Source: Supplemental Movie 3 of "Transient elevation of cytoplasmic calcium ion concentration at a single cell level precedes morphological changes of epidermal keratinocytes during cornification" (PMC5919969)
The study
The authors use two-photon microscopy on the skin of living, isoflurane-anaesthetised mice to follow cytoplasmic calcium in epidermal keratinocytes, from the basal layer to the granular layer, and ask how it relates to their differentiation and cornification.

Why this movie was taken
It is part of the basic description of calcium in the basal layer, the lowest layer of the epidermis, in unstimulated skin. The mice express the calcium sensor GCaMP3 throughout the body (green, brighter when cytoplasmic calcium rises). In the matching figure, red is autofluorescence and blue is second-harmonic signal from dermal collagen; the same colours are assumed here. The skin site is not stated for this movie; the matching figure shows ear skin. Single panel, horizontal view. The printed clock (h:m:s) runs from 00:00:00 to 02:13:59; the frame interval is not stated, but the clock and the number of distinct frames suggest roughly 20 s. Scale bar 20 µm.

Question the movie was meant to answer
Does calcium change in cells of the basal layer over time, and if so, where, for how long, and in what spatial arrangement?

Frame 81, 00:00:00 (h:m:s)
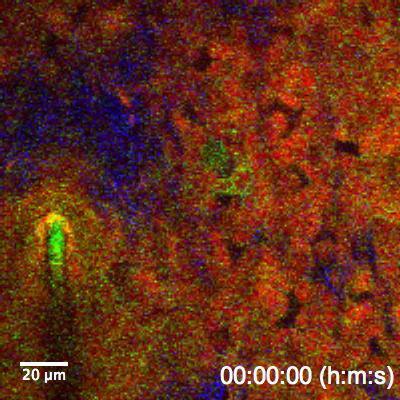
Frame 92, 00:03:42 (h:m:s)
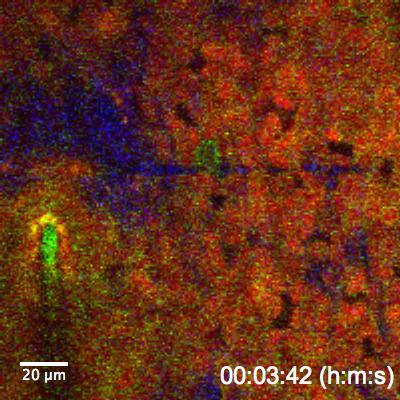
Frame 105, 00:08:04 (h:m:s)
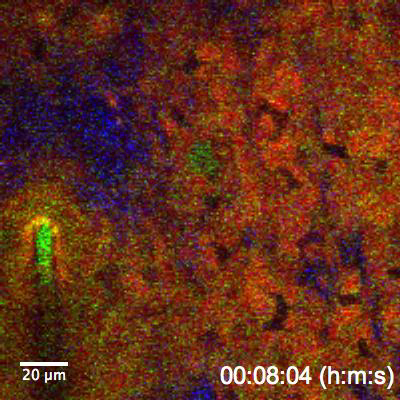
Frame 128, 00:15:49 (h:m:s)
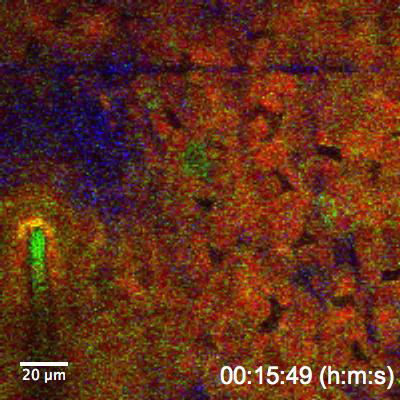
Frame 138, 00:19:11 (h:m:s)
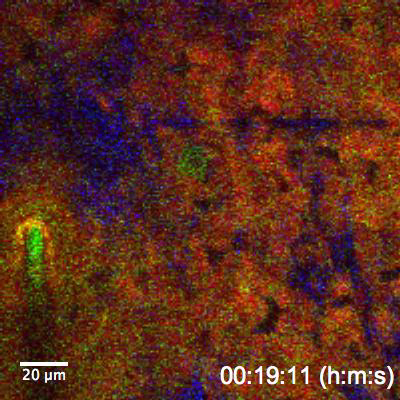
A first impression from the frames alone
One sessile cell in the basal plane keeps raised GCaMP3 for 134 min. Frames: the cell has more GCaMP3 and less autofluorescence than the keratinocytes around it from first to last image, and keeps its place among its neighbours while the tissue drifts. Notes: about 1.6-1.7 times its surroundings, with extra rises at 20 s, 01:06:59 and 01:48:04, so the sensor is not saturated. Established: spontaneous rises in basal keratinocytes are brief. Inference: either a keratinocyte in a long calcium-high state (for example committed to leave the layer or near division), or a non-keratinocyte such as a Langerhans cell, resident T cell, Merkel cell or melanocyte. Low autofluorescence favours a different cell type or state. No division or exit from the plane is seen.

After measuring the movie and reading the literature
The constantly green cell was already reported
One spot in the lowest layer of living mouse skin glows steadily with a calcium sensor for over two hours, as the authors already reported, but the movie cannot show that its calcium is really high, and its two halves do not always light up together, so it may not be one cell.

The finding is real and already in the source paper. Missing tests come first: this movie has no reference protein, z-stack, membrane label or cell-type marker, so neither raised calcium nor cell identity can be established.

Seen: one body, about 14 by 11 µm, in the basal sheet of one movie is greener for its autofluorescence than 252 comparison sites in 399 of 399 frames. Its green stays near 1.56 times its surroundings for 134 minutes while both dim together; its red stays at 0.63. After drift correction it keeps place, size and shape, without division or departure.

The authors knew this. The movie opens with a sketch labelling an 'Oval fluorescent cell', its legend speaks of 'a continuously fluorescent cell', and the text calls it rare, larger than basal keratinocytes and uncharacterized. The basal-layer figures and the supplement do not trace or identify it.

The first reader's inference is partly supported. Low autofluorescence, filled green and stability favour a different cell type or state; that is inference. High calcium is not shown. During clustered spikes the body gains about as many counts as responding neighbours, from a higher baseline, as a constant green offset would; lower fold change would also fit raised calcium. The described ring round a dark centre is weak (centre/edge 0.91), and all three extra rises belong to spikes shared with neighbours.

One detail I did not find in the paper: in 2 of 3 rises only the lower half brightens (1.9 and 1.6 times); in the third both do. These are the only 3 of 399 frames where the halves differ by over 4 sd, and a left/right split shows nothing similar. The border lies at the same place on the object although drift had moved it about 15 scan rows. Against two cells: both halves have similar baselines, one event lights both, and nearly all surrounding activity in the two frames also lies below the border, so an onset during the scan is not excluded. A partial-cell signal is also possible. I give two compartments about 30%.

No similar cell was recognised in 4 other basal-layer movies, but they last about ten minutes and have uneven background. Large spikes hit the body 4 times; 13.5% of positions equal that, many beside it, so clustering around it is not established.

The nearest other study opened reports short basal spikes; the passages read mention no such steady cell. Oral Merkel cells of similar size show almost no resting GCaMP6f signal.

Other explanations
1. Keratinocyte held in a calcium-high state (about 20%). For: lower fold change in spikes. Against: low autofluorescence, filled green, about 1.7 times the median keratinocyte area, no division or exit; basal spikes elsewhere last seconds.
2. Two adjoining or overlapping cells (about 30%; overlaps the best explanation). For: lower half alone fires in 2 of 3 events with a nearly closed outline; border at the same place on the object (rows 155-159 in frame 82, 153-159 and oblique in frame 280) although drift had moved the object about 15 rows on the scanner between them, so it is not a fixed scan row; red map also has two parts. Against: in 1 of 3 events both halves fire; baseline is similar in both halves (green 1.56 and 1.65, red 0.61 and 0.67); an onset during the scan is not excluded, because in both frames almost all nearby activity also lies below the border (rows 142-154: 14 and 7 pixels; rows 170-185: 458 and 275); a partial-cell calcium signal would look alike.
3. More GCaMP3 protein or green autofluorescence with normal calcium (about 30%). For: offset pattern, normal increments. Against: nothing decisive; no reference protein.
4. Typical dendritic Langerhans cell or epidermal T cell (about 5%): dark dendritic/angular cells here are dark in both channels; this object is oval and bright.
5. Display, drift, saturation or splicing artefact (<2%): a check.

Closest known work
PMC5919969 (source, opened): same cell, same movie, same persistence and size remark; it does not measure or identify the cell. Left as new: only the numbers, the low autofluorescence and the half-only rises.
PMC10140546 (opened, passages read): basal-layer GCaMP6s in live mice; single-cell spikes 66%, clusters 31%, waves 3%, short durations. Same tissue and cluster pattern; in the passages found no persistently bright cell, and no hits for Merkel, Langerhans or melanocyte.
PMC10800296 (opened, passages read): ex vivo oral GCaMP6f Merkel cells, about 9-12 µm, virtually no visible resting fluorescence. Similar size, but this weighs somewhat against a resting Merkel cell (different sensor and site).

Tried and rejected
First event detector gave 308 events, many beside scan-line artefacts, and its summary was cut off; replaced by large events with normal red: 11 events, 3 touching the cell. Four hit a slightly enlarged footprint against a mean of 1.1 at random positions, but 13.5% of positions equal it, many of them next to the cell; so 'frequently around' is neither proved nor refuted. Nuclear exclusion by watershed is not decisive (keratinocyte centre/edge 0.66-1.20 includes the object's 0.91). Peak against baseline did not separate calcium from sensor. Test for scan-onset explanation of the half-only rises did not exclude it. First registration failed.

